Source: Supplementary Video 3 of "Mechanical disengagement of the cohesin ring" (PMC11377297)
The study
The authors purify fission yeast cohesin, a ring-shaped protein complex, load single complexes onto λ-DNA tethered by both ends to the surface of a flow cell, and use optical tweezers with TIRF fluorescence imaging to measure how they respond to force. No cells are filmed.

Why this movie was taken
It is an example of the basic pulling experiment. A streptavidin-coated bead, held in the optical trap, is attached to a biotin tag on a cohesin loaded on DNA, and force is applied. In the force measurements the pull is perpendicular to the DNA at 0.16 µm per second. One greyscale panel; the dye is not stated for this movie, but the paper stains DNA and beads with Sytox Orange when they are to be seen. Which bright objects are beads, and what the small grey dot near the centre marks, is not stated. The printed clock runs from 00:00 to 00:54 min:s. Scale bar 5 µm.

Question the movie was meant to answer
How do the DNA and the bead attached to it through cohesin behave while force is applied?

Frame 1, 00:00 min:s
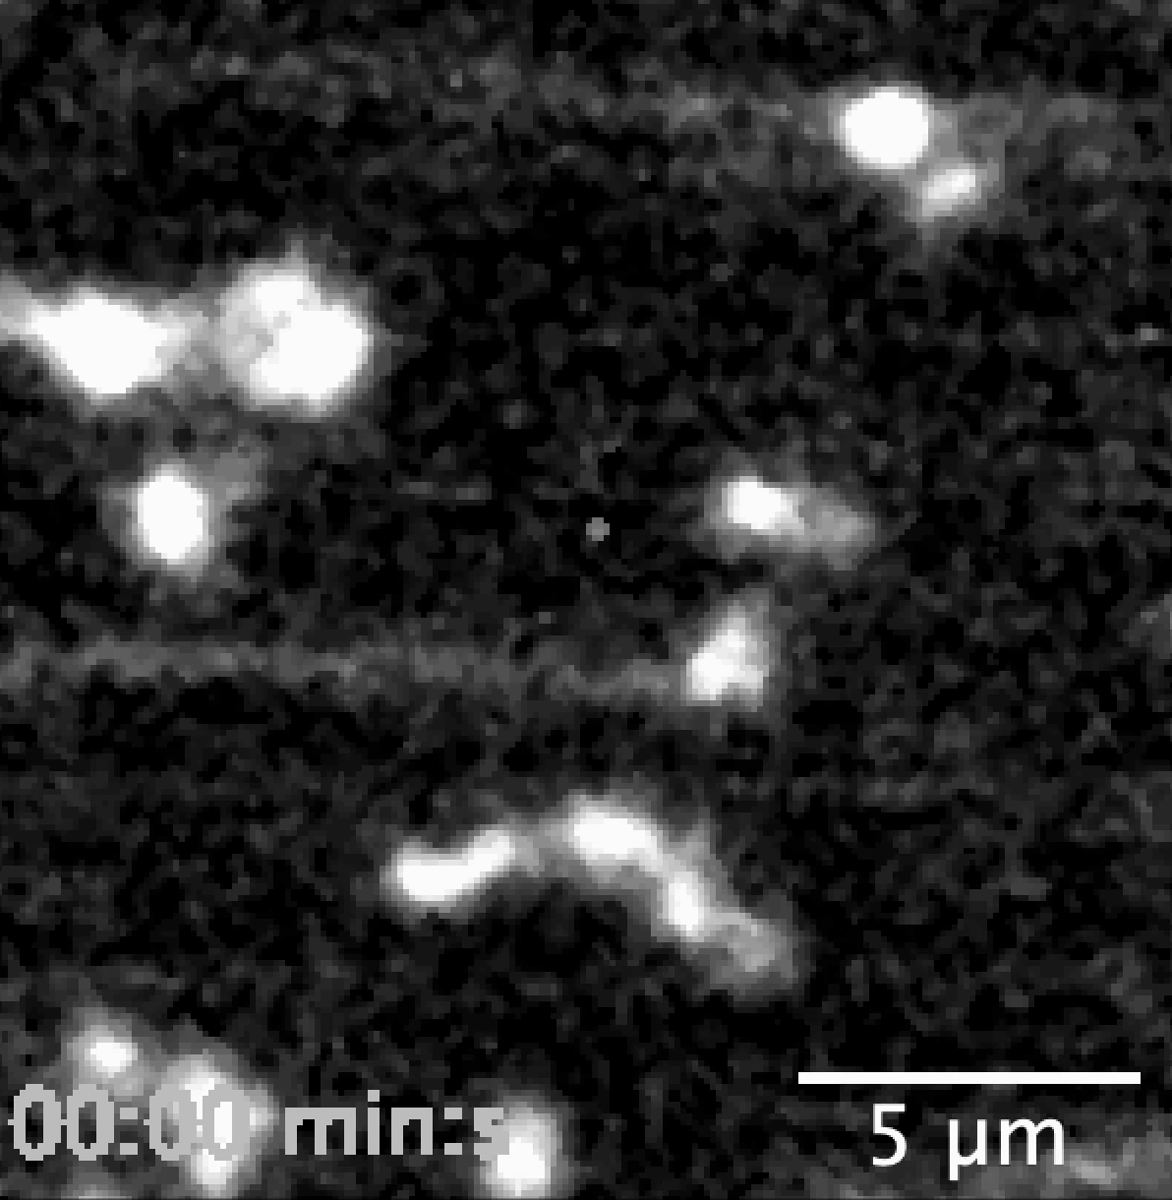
Cohesin is a ring built from two SMC proteins, Psm1 and Psm3 in fission yeast, closed by the kleisin Rad21. From other work, a loader and ATP let the ring entrap DNA topologically, so it can slide along the double helix without letting go. In cells, cohesin holds sister chromatids together against spindle pull, so the ring and its interfaces must bear load. Here one biotinylated complex becomes a link in a mechanical chain, running from trap to bead, streptavidin–biotin, cohesin, λ-DNA and the DNA's two surface anchors. Pulling the bead sideways should bow the DNA toward it. The chain should then hold, slide along the DNA or give way at its weakest link, and a break alone would not tell which link failed.

At the start, the DNA shows no sign of lateral load. The clearest molecule, probably λ-DNA, runs as a faint, nearly straight line from the left edge to a bright body below the centre, with no sharp kink. Its slightly fuzzy outline suggests slack and thermal motion. A fainter strand may cross the top. The brightest compact bodies could be beads or clumped, stained DNA, and the bent chain lower down is probably aggregated material. Neither the trapped bead nor cohesin itself can be identified yet.

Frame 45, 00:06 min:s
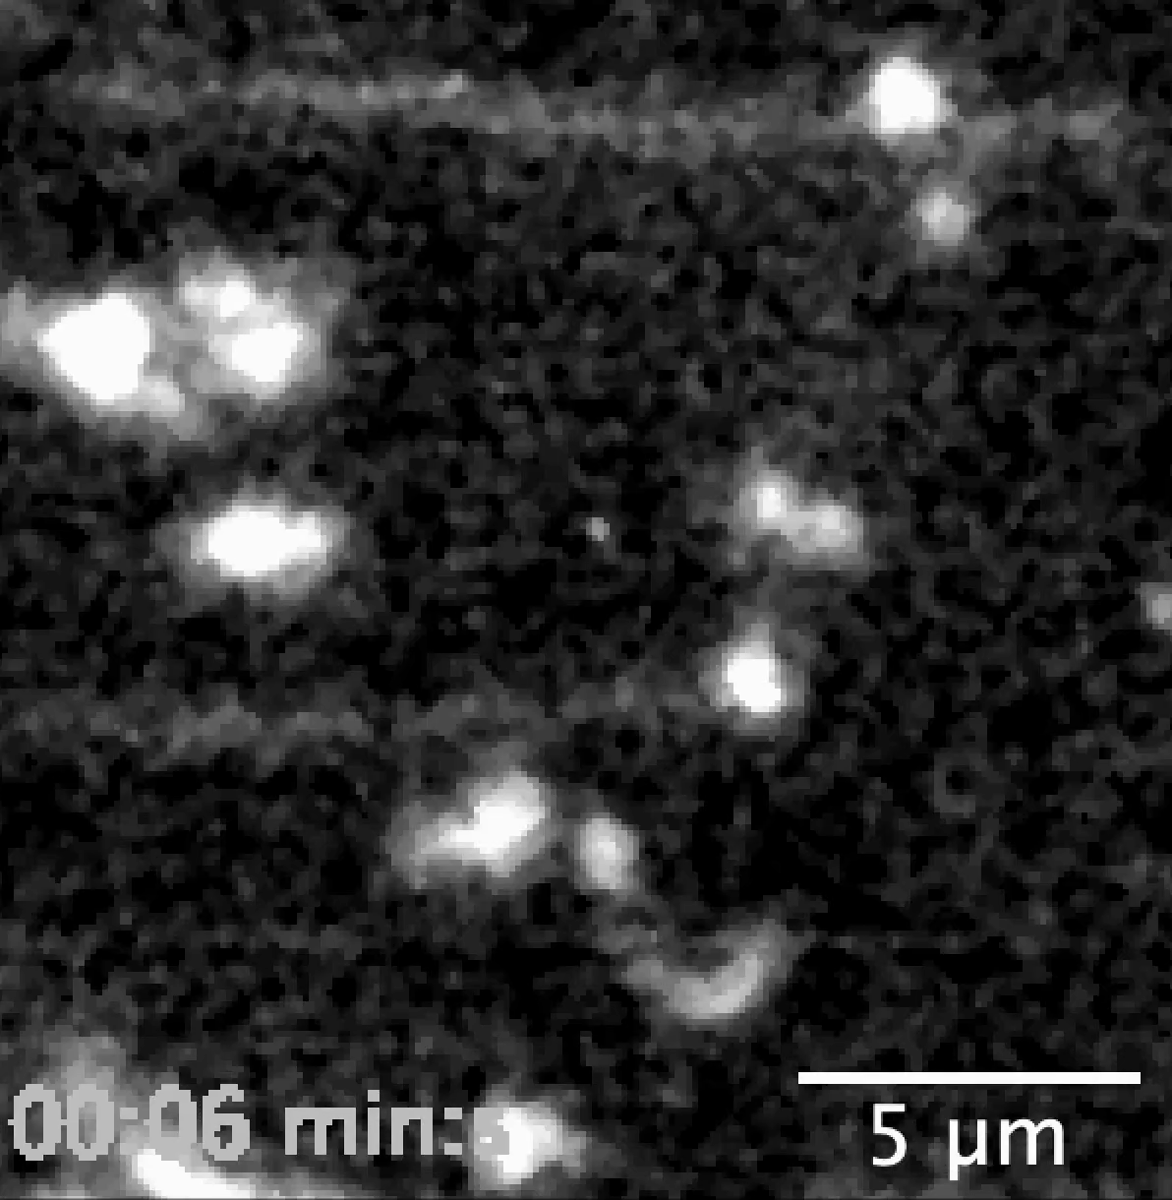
The doubly tethered DNA is still unloaded and moving thermally. The lower strand wanders sideways by up to about a micrometre, but it goes back and forth and stays a shallow, blurred curve. A bead pulling through cohesin should instead draw the DNA steadily to an apex, with a straight arm on each side, and neither strand shows this. Such excursions fit a double helix longer than the distance between its anchors, leaving slack that a pull must take up before tension rises. The upper strand is now clear, and it wavers in the same way; its visible ends lie about 15 µm apart by the printed scale bar.

Most of the bright bodies change shape within a second, so they are unlikely to be rigid beads. I would revise the lower "aggregate": it repeatedly bends, separates and compacts, more like flexible DNA coils, probably molecules held by one end. The small central dot never moves while everything around it fluctuates. Companion movies of the study carry similar fixed dots, so it is probably a camera defect and says nothing about bead or trap.

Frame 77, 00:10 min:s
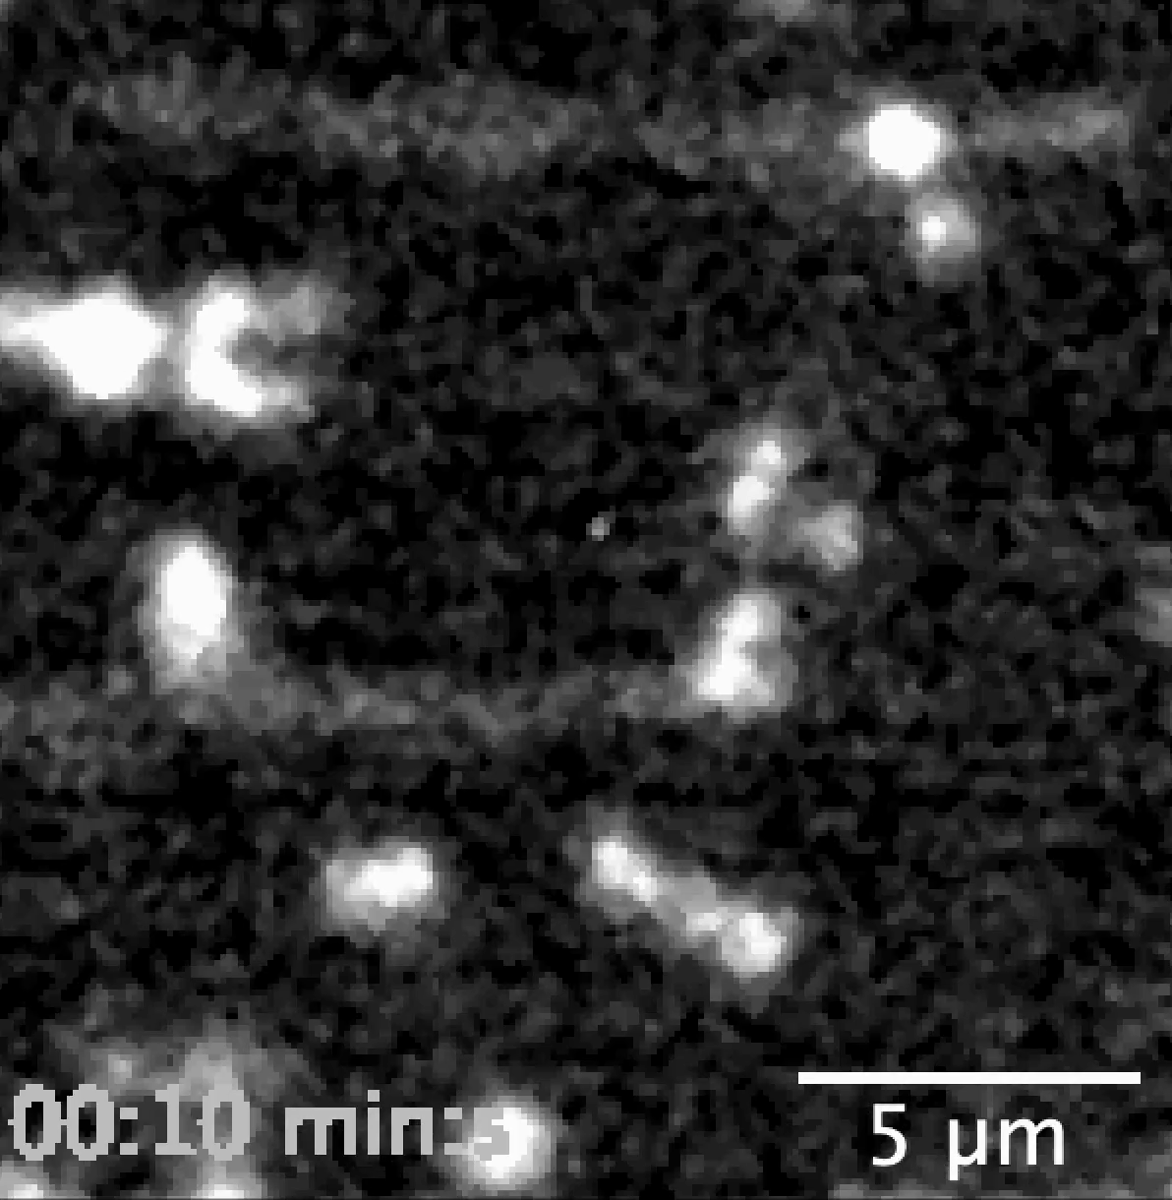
The doubly tethered DNA still carries no visible sideways load. Both strands remain shallow, blurred curves without a lasting apex, so thermal bending of slack double helix still explains them. Nor has the pull begun through the stage: the most compact surface-held body, at the left, keeps its place to within about 0.1 µm.

The bright body at left, above the lower strand, swings from lying along the DNA to pointing across it, and its tail reaches the strand. It then stays there, wobbling, and the DNA does not follow it into a bend. This looks more like a singly anchored coil pivoting, perhaps only overlapping the strand, than a bead pulling through cohesin. The round body on the upper strand moves sideways by roughly half a micrometre but unsteadily, keeping its place along the DNA. It could be an attached bead or a DNA clump; without a bend in the DNA around it, cohesin linkage cannot be inferred.

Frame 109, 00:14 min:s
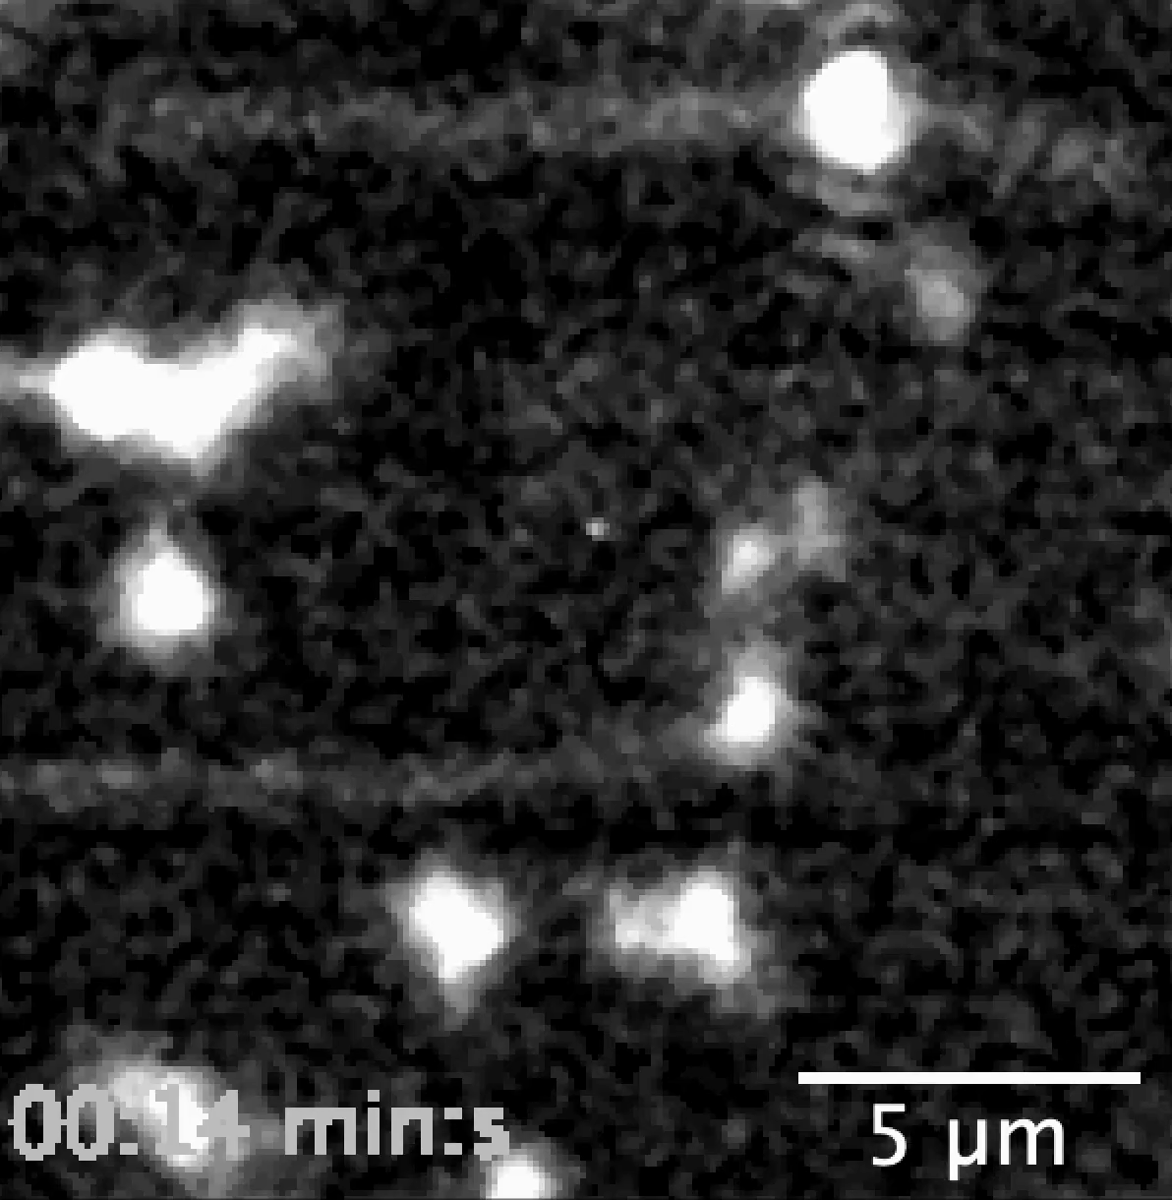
The chain gains its handle here, and then the pull begins. By 00:11 the body on the upper strand has become larger and brighter, has jumped about 0.8 µm, mostly along the DNA, and has stopped wandering; through 00:14 it holds its place to within about 0.1 µm while the coils around it fluctuate. Faint arcs beside it suggest light scattered by a bead, and such steadiness fits an optical trap. Most simply, a bead already loosely tethered to this DNA was captured; a new bead arriving over a DNA clump is less likely but not excluded.

From about 00:12–00:13 the surface-held material starts to move away from the bead. The compact body at left, still until then, travels about 0.5 µm by 00:14. The stage is therefore probably carrying the anchored DNA past the trapped bead. The upper strand passes the bead without a lasting apex, so it does not yet report load: its slack must be taken up first.

The lower strand shifts about a micrometre in the last second, more than the surface does, so most of that is probably thermal. A coil below reaches it at 00:13, then recoils by 00:14, like singly anchored DNA.

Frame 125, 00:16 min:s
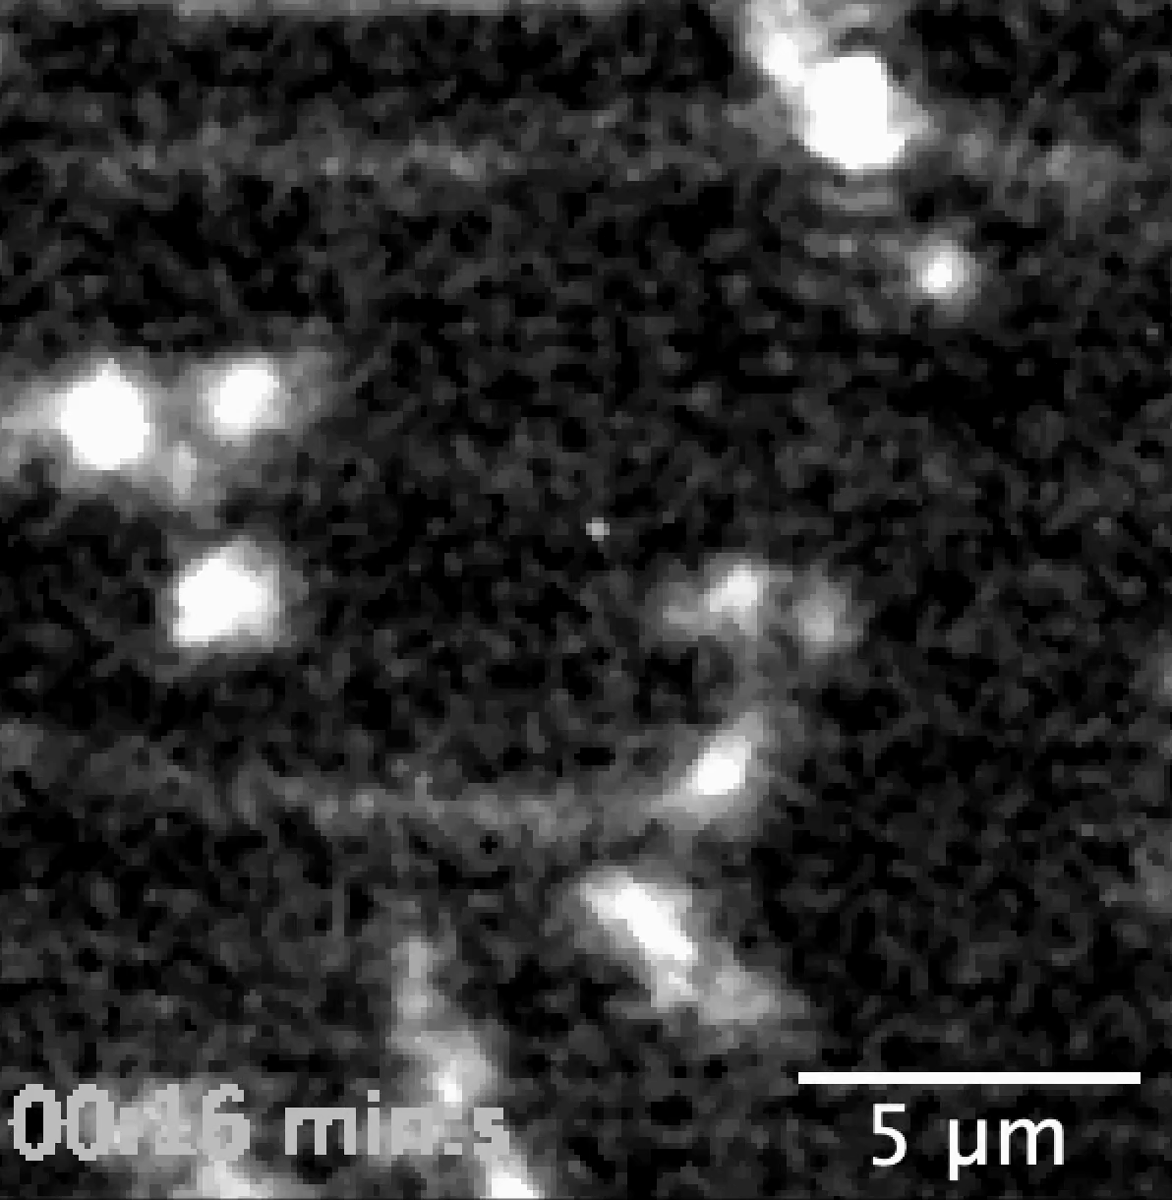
The pull continues, but slack still hides it from the bead. The surface-held bodies move about 0.4 µm further from the bead by 00:16, and the upper double helix goes with them, drifting about half a micrometre sideways between 00:15 and 00:16 while the bead stays in place. The strand now passes beside the bead's centre with no apex or straight arms. Bead and DNA therefore still move independently, as expected if a loose tether joins them; the bead's glare could hide one. A flexible body, probably a surface-held DNA coil carried in by the same movement, reaches the bead's far side by 00:16, but one contact does not show attachment.

The lower strand bows one way at 00:15 and reverses by more than a micrometre at 00:16, mostly thermal bending. The bright body at its end follows that reversal, hinting that it is joined to this DNA. The singly held coils below stretch from compact blobs into elongated tails, consistent with DNA relaxing and extending around one anchor.

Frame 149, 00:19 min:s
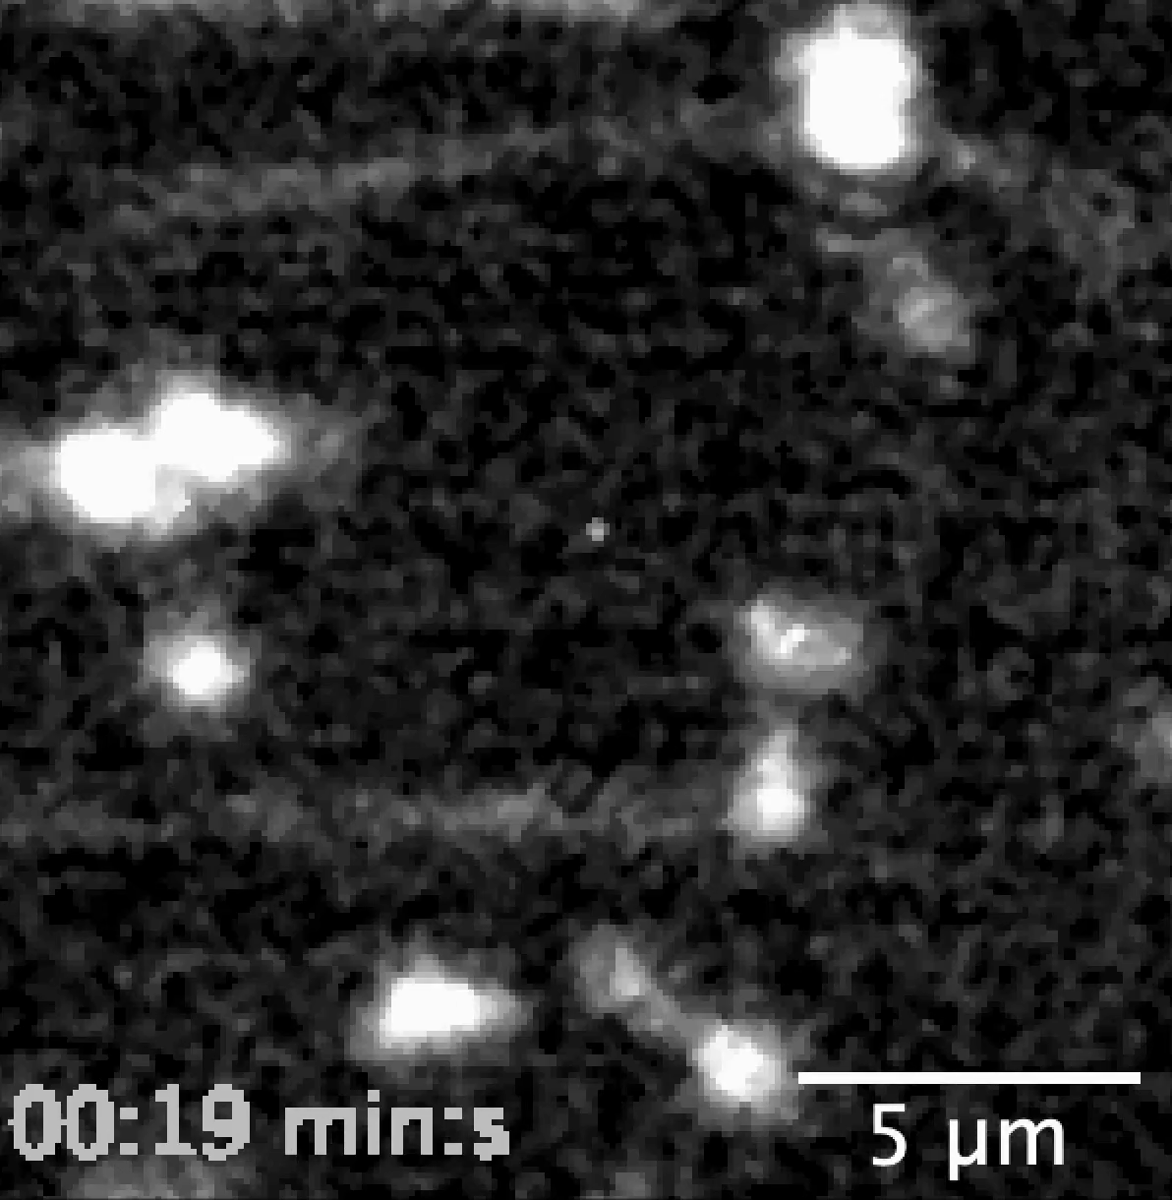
The upper DNA is now being drawn into a peak at the bead, the first sign that the two are linked. From 00:17 the double helix slopes up to the bead and falls away beyond it, more steeply on the shorter visible side. That shape lasts through 00:19, longer than the earlier thermal swings. The loose tether allowed for at 00:16 is therefore the better reading.

The bead hardly moves. The neighbouring coils, most clearly those at left, continue to shift the opposite way, by about 0.8 µm in three seconds. This is the travel that began at 00:12–00:13, now strong enough in sum to lift the DNA relative to its anchors: the surface carries the tethered ends past a bead held in the trap. The flexible body beyond the bead merges with it by 00:19, as the same travel would predict.

The arms are still shallow and blurred, so the pull is probably just taking up slack at low tension. Cohesin is the intended link, but DNA stuck directly to the bead would look the same. The lower strand forms no such peak.

